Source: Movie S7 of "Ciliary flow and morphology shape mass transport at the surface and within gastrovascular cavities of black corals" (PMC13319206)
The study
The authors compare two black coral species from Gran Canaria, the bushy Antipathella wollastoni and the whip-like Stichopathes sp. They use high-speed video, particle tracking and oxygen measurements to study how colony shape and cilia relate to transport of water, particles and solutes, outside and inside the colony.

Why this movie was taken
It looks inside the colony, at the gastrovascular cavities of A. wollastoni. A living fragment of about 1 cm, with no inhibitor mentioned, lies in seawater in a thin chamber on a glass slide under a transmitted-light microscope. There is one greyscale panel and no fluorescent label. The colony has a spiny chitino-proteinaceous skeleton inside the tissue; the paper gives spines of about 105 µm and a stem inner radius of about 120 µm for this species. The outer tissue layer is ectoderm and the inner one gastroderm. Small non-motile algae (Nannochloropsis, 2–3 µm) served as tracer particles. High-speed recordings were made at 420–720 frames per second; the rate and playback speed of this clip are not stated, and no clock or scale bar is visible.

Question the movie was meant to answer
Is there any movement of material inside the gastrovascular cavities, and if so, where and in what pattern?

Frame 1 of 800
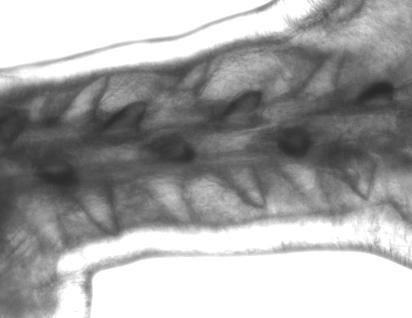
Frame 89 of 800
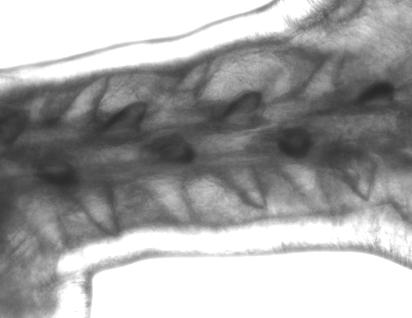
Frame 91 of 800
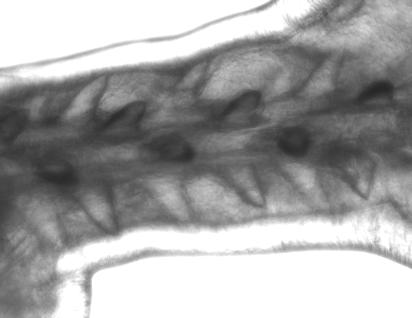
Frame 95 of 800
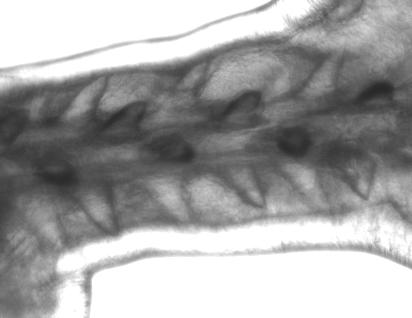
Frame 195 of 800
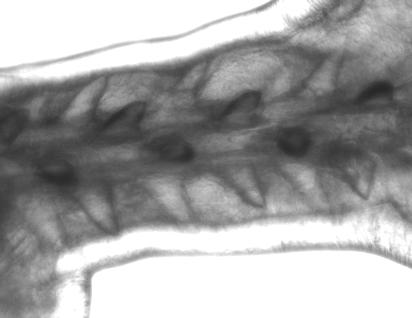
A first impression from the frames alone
Two opposed streams share one narrow gastrovascular space and close into a loop around the spines. Seen: tracking in the notes shows bodies near the outer wall moving toward the wider end while others return beside the stem toward the narrower end. Around frames 703-729, material turns from the outer lane up toward the stem and joins the inner lane. The skeleton and wall stay nearly still. Established: one squeezing pump tends to push fluid one way at a time, whereas ciliated surfaces can hold opposed streams. Inference: the gastroderm runs a two-way internal circulation between polyps, with the outer-wall lining and the lining over the skeleton probably beating in opposite directions. This is the movie's strongest answer to whether material moves inside.

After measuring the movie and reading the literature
Two-way streams run inside a black coral's branch
Inside one living black coral branch, particles flow in opposite directions side by side at the same time and turn near the spines, but no particle could be followed all the way round, so a closed loop is not proven.

The opposed streams are real; the closed loop is not established. No body was followed all the way round. Of 34 tracks through the right-hand turn, one ended in the stem-side lane, seven left toward the wider end and 26 were lost; none of 19 tracks starting in the outer lane was followed past the spine. The timing test also failed at the step from the turn into the inner lane.

What is seen is this. After a jolt near frame 90 the branch stays still to about 0.1 px. In the lower flank, bodies near the outer wall move toward the wider end and bodies beside the stem move back. Outer, inner and return lanes held their directions together in 13 of 14 windows. Tracks agree: 15 to 1, 7 to 1 and 16 to 3. Flow turns up at the right (20 to 3) and down at the left (10 to 2). Shuffled frames and static control lines do not reproduce the lanes. A few bodies link the right turn to the inner or return lane: one tracked (frames 677-725) and one by eye (frames 637-661). An open three-dimensional circuit fits these counts at least as well as a closed ring.

The cause is untested. A still wall with simultaneous opposed lanes argues against squeezing and fits a ciliated lining, but internal cilia are not resolved and nothing was inhibited. Opposite beating of the wall and skeleton linings is not needed, since one driven wall can produce a return stream. The upper-flank inner lane runs toward the wider end (18 to 7), unlike the lower inner lane, so the skeleton side does not have one fixed direction. The upper outer lane shows no direction beyond the shuffled control (14 right, 19 left), and I withdraw the earlier claim about it.

The paper already reports bidirectional flow here and credits spines with dividing the cavity; Fig. 7B marks where particles moved without direction. Fig. S6 shows a tentacle, not this cavity. The nearest other paper opened summarises simultaneous two-way flow separated by baffles in work on hydroids and octocorals. What is left is the lane layout and its simultaneity in one branch of one specimen. The other internal movies show tentacles and cannot test it. Absolute speed is unusable because the clip's frame rate is unknown. Depth-resolved tracking with a cilia inhibitor would decide both driver and closure.

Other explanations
1) Muscular pumping that reverses in time: lanes were opposed together in 13 of 14 windows with drift about 0.1 px or less; about 3% as the cause of the opposed lanes. A slow reversal longer than the clip is untested.
2) One-sided ciliary drive with passive return: fits all counts; about 45%, within the ciliary account.
3) Open three-dimensional streams that look like a loop in projection: 7 of 34 right-limb tracks exit to the wide end and a stream passes over or under the stem (stem band 9 left, 3 right, but only 13 tracks; one streak from the upper flank, frames 641-681). About 60%, compatible with rival 2.
4) Leak at the cut end or outside pressure: would favour net one-way flow; about 10% as main driver, untested.
5) Drift, compression or noise: rejected for the lower lanes by shuffled and static controls; not rejected for the upper outer lane.

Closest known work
PMC13319206 (opened): same movie, already reports bidirectional internal flow and the role of spines; left over here are the lane directions, simultaneity count and turns.
PMC11658467 (opened): nearest other paper; it summarises Harmata et al. 2013 (not opened) on hydroids and octocorals, with ciliary motion and sequentially or simultaneously bidirectional flow separated by baffles. Same kind of flow; differs in animal and in having spines. Its own flatworm flow is muscular and alternates.
PMC9723675 (opened): stony coral infection; only cites Gladfelter 1983 on Acropora internal circulation (not opened).
PMC7200650 (search result only): external ciliary vortices.

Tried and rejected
Coarse long-lag correlation gave no pattern; short lags did. In five-block stationarity, 65-75% of vectors kept direction and 8-17% reversed; the inner box kept only one usable vector. Several kymograph blocks peaked at the opposite sign in the upper outer and stem-band lanes. Strict trackers gave few tracks. No usable ciliary beat peak: the same sampling-limit peak appeared in most regions including the skeleton control. Time-lag test of the whole loop failed at several steps. Complete left U-turns 0. Upper outer lane direction withdrawn after counting. First other-movie run returned nothing, repeated in a check.

